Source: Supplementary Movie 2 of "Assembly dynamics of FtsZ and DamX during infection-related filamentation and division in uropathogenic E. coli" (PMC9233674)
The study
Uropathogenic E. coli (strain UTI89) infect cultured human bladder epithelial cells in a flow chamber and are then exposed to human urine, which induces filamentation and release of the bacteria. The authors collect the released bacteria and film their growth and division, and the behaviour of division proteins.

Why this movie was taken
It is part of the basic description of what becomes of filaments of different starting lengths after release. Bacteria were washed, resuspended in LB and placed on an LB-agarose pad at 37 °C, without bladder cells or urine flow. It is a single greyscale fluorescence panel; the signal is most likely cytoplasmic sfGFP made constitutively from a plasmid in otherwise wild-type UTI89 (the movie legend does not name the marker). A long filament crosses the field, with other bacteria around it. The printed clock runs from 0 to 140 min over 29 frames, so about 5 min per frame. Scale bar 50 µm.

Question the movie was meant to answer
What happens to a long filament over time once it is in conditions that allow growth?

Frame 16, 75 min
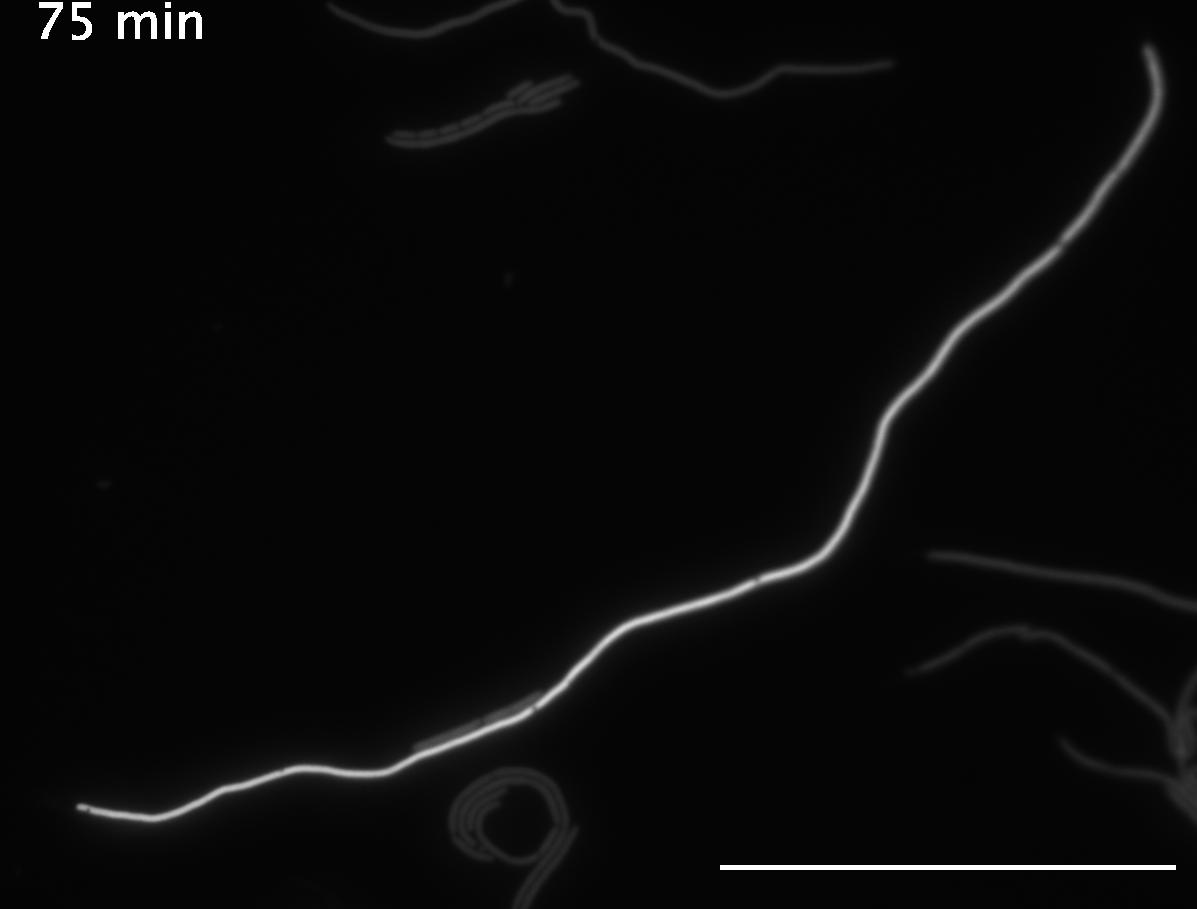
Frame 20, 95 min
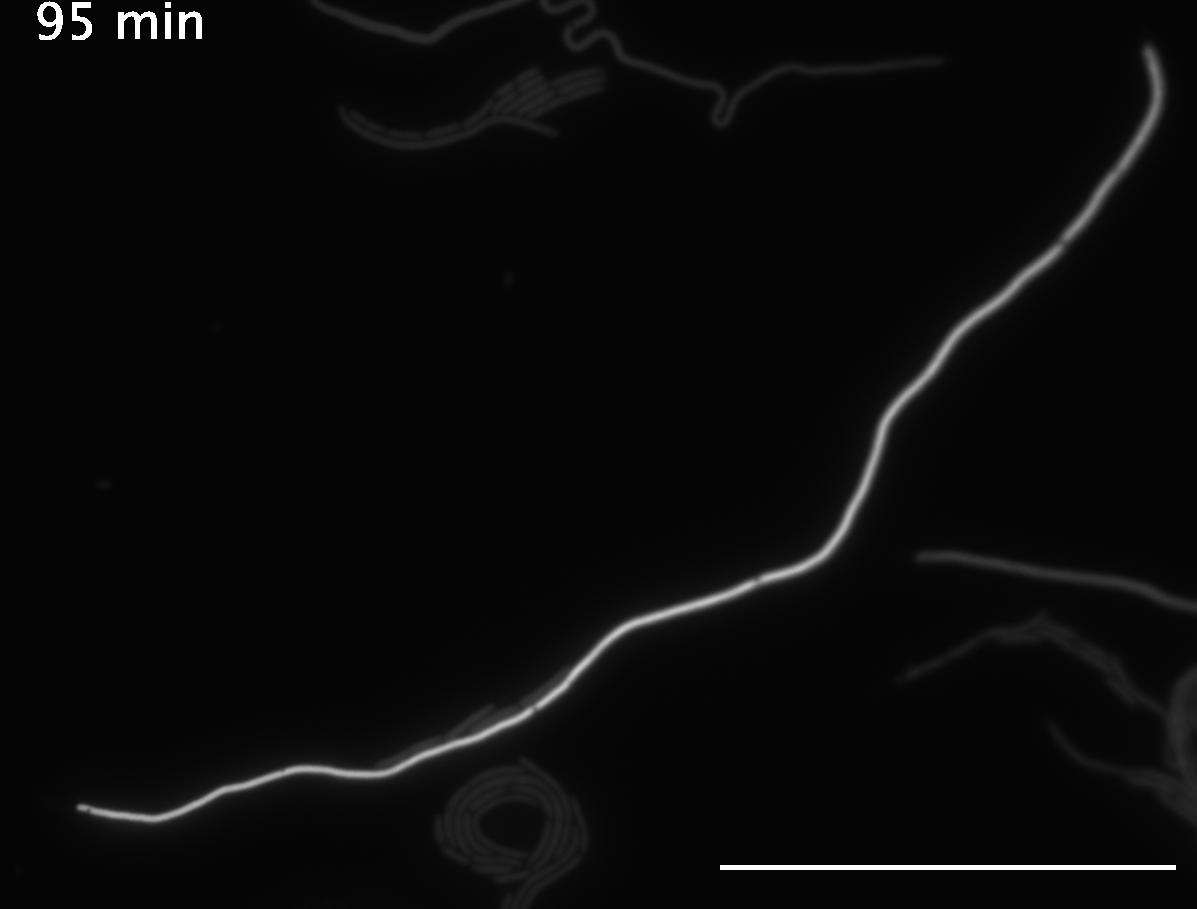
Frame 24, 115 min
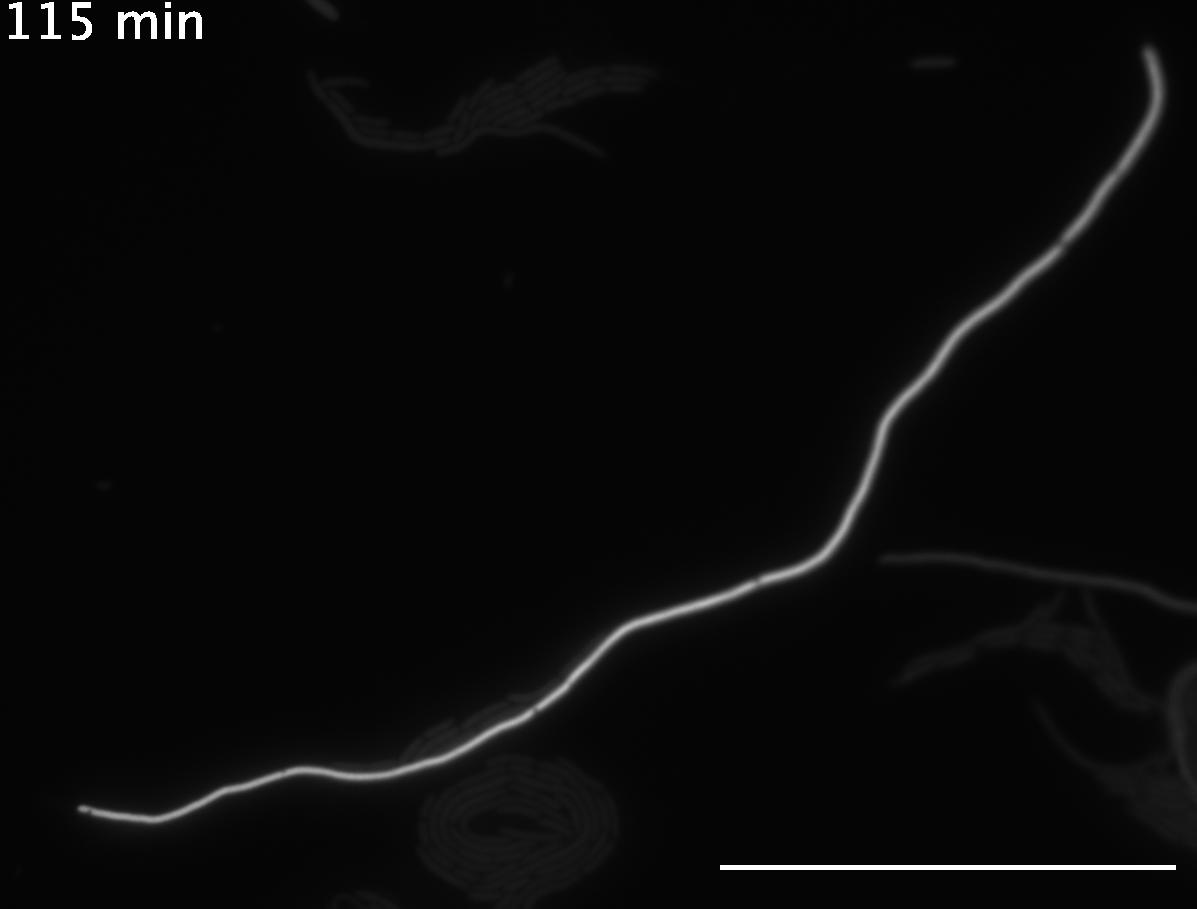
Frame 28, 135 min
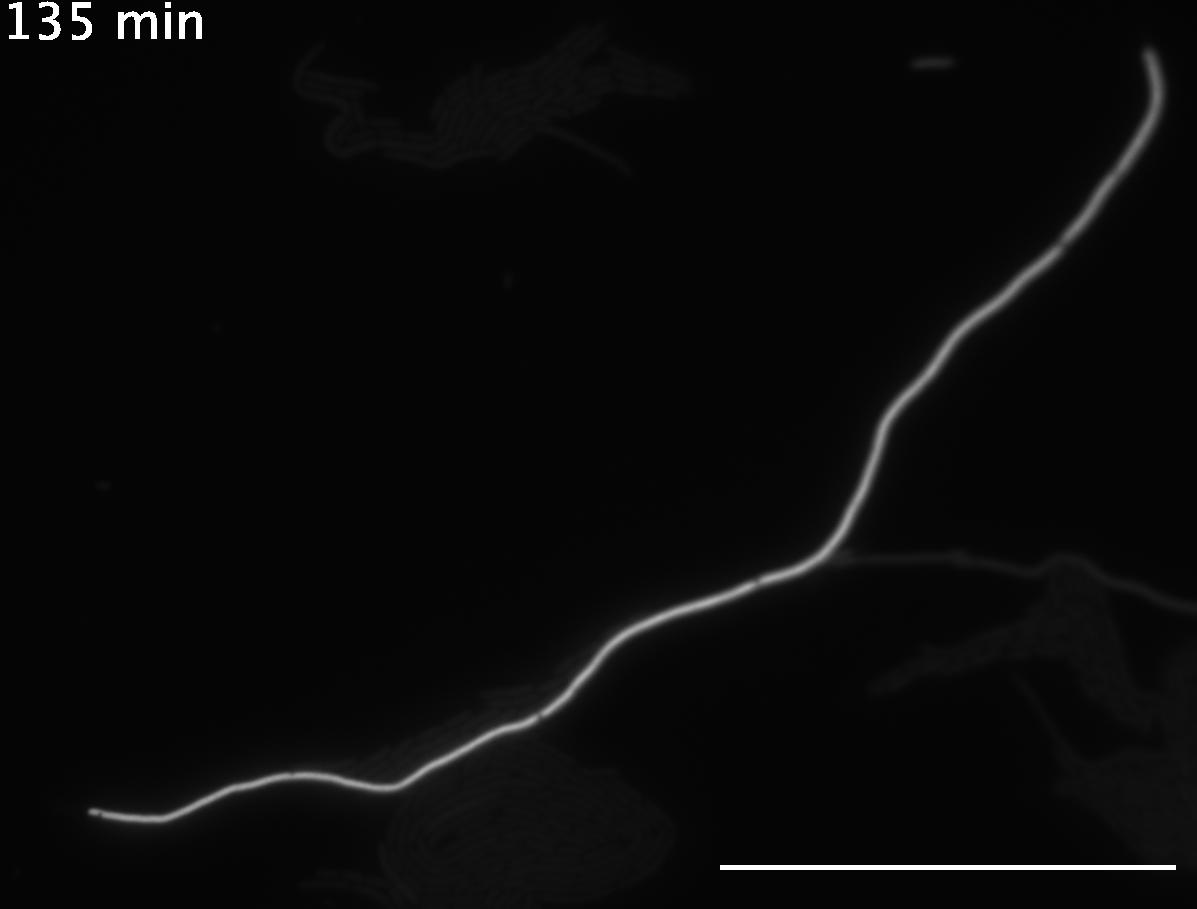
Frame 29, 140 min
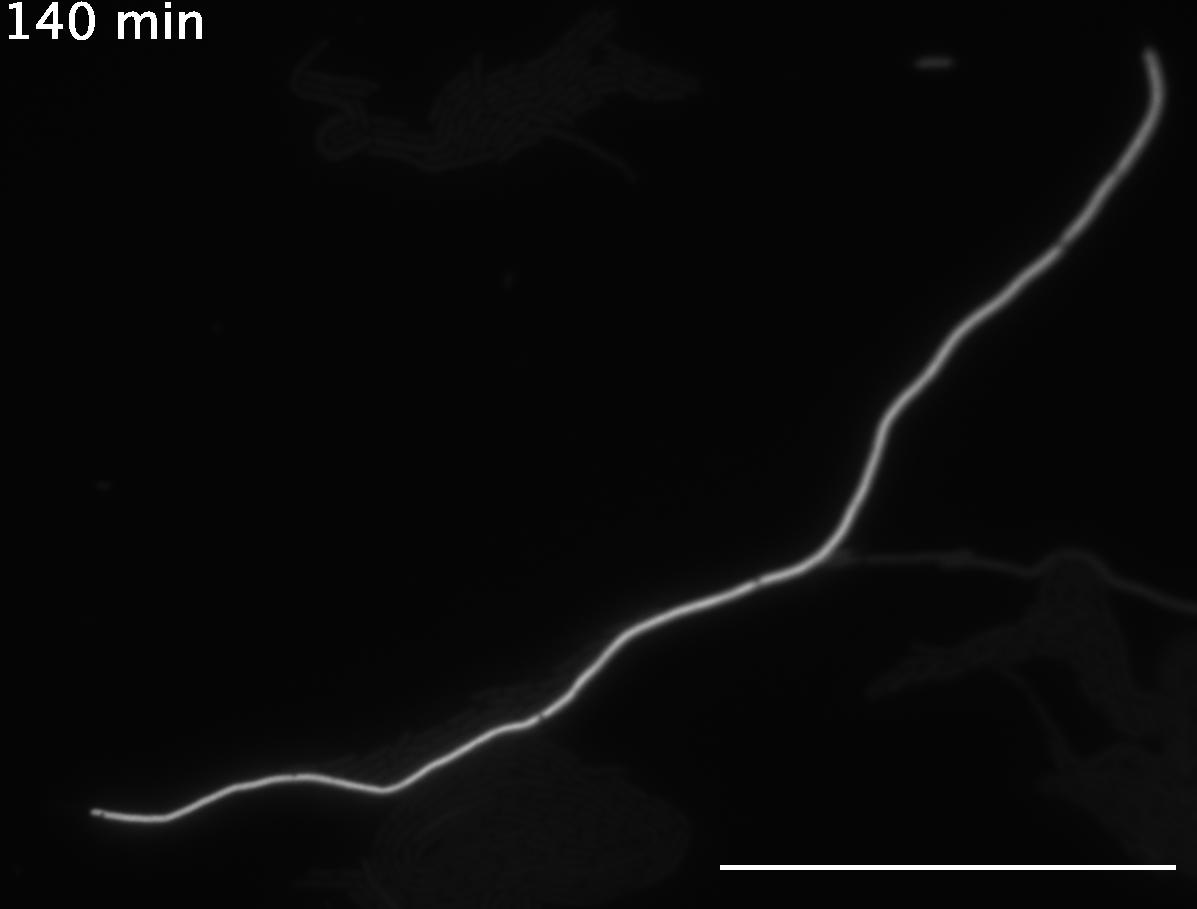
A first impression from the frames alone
Lysis spares two separate pieces, one of which then disappears and one of which persists and brightens. Seen: most of the body loses its signal between 110 and 115 min. A tip piece and an edge fragment remain in place; the edge fragment is gone by 120 min, and the tip piece stays to 140 min without growing. No clear gap marked the tip piece beforehand. Inference: an apparently continuous filament already contained sealed compartments, so unseen septa may act as bulkheads that limit damage. The loss of the edge fragment could be a second lysis or displacement out of the field.

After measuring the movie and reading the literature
Bursting filament had already pinched off end pieces
One very long bladder-infection bacterium burst within ten minutes of dividing near one end: a short end piece already cut off there kept its contents but did not grow, a middle piece burst about five minutes after the main body, and a similar short piece stayed intact at the other end.

Limits first: this is one filament, no other opened movie repeats it (0 of 5), and closure, viability and cause were not stained for.

When the filament at the top of Supplementary Movie 2 bursts between 110 and 115 min, two pieces keep their fluorescence: one at the field edge, gone by 120 min, and one at the tip, which lasts to 140 min. The movie crops away most of the left arm. Supplementary Movie 1 is the same acquisition, shows that arm whole, and adds brightfield.

At 100 min the left arm looks continuous. At 105 min brightfield shows two constrictions, and at 110 min the end rod has slid past its neighbour. The main body meanwhile swells from about 1.0 to 2.1 µm in fluorescence width, then empties. The neighbouring 12 µm compartment, whose lower end is the 'edge fragment', outlasts that burst and lyses in place within five minutes. The end rod stays intact. So the bulkhead idea fits the left arm, but the divisions there were visible and recent, not hidden. At the right tip, outside the brightfield crop, a brightness step one frame before the burst only suggests the same.

The two end pieces are 4-5 µm, the paper's size for first pinched-off cells. Neither elongates: the left stays at 4.3-4.7 µm for 35 min, the right goes from 4.6 to 3.8 µm in 25 min, mostly in the last frame. Their total fluorescence rises 58% and 55%, while the colony dims and the long filament is flat or fades by 9-12%. One end rod cut from a sister filament at 70 min, judged by eye, had divided by 85 min and its daughters were dividing by 105 min, so the medium allowed growth. But the middle piece of the bursting filament lengthened from 10.2 to 12.4 µm before it lysed, which argues against a growth defect in all daughters. Continued protein production in the ends is inferred; focus change and a temporary lag are not excluded.

The paper describes end pinching and sudden lysis as separate outcomes; Fig. 1e shows a live end rod on a dead filament. I found no statement that its example of bursting had just divided. By its wording, 'lysed' filaments did not divide and 'viable' ones divided at least once; this filament meets the second rule although its body lysed. Whether it was counted is unknown.

Watching such end rods for hours with a DNA label and a death stain would tell anucleate, damaged and delayed cells apart.

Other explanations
1. Separate bacteria overlying the filament. Against: the left end piece is continuous with the filament to frame 21 and is seen cut off; the right piece has the filament's own end position (955, 954 in frames 23-24). <2%.
2. Edge fragment displaced out of field. Against: its ghost lies in place in Movie 1. <2%.
3. Resealing after rupture or trapped cytoplasm. Against on the left: division precedes the burst. At the right tip not excluded, though the step is present one frame earlier. About 10-15% for the right tip.
4. Brightening by display scaling: excluded by controls that stay flat or dim. By condensation: would not raise the integrated signal. By focus: not excluded, though both ends rise 55-58%. Continued sfGFP synthesis or maturation without elongation is the simplest reading, about 70%, untested.
5. End pieces stopped by the neighbour's lysis rather than before it. The left piece is 4.41 and 4.48 µm in frames 22-23, before the burst, and already brightening (41 to 48); one 5-min interval is too short to decide.
6. A temporary lag after division, not arrest. Not excluded: follow-up is 25-35 min.

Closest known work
Nearest, opened: PMC9233674 (source). Same: end pinching-off, piece size, sudden lysis, and Fig. 1e's live end rod on a dead filament. Left as new: the time order in one filament (division, burst of the body, separate lysis of a middle piece) and the two end pieces that brighten without elongating.
PMC8372035 (opened, keyword passages): filamentous E. coli under beta-lactam bulge, swell and lyse; same swelling-then-burst order; drug-induced, no compartment sparing in passages read.
PMC4981707 (opened, keyword passages): DamX and reversible UPEC filamentation; no sparing event in passages returned.
Not opened, search openings only: PMC8123628 (SulA overexpression leads to lysis), PMC8809332 (Aspergillus septa needed to survive wall stress; the bulkhead idea in a fungus), PMC10333910 and PMC7082316 (filamentation and lysis under beta-lactams).

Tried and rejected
Rejected by test: overlying bacteria, displacement of the edge fragment, global display scaling. No usable second burst in sampled frames of Movies 3-6.
Against or weakening my reading: the middle piece elongated about 20% in 10 min, so non-growth is limited to the end pieces; the left piece's axis brightness levels off at frames 28-29 (66.7, 65.3); the right tip's window total falls from 11402 to 9354 at the burst, because that window also held part of the body before it; brightfield line profiles along the second septum show no clear feature, so the constriction there rests on the images and on the GFP dip (51 between 62 and 75+ in frame 23, slight in frame 22, none in 20-21); right-tip step fits before frame 23 are inconsistent; two of three long-filament control regions fade 9-12%. The sister end rod used as a growth control is n = 1 and was judged by eye.

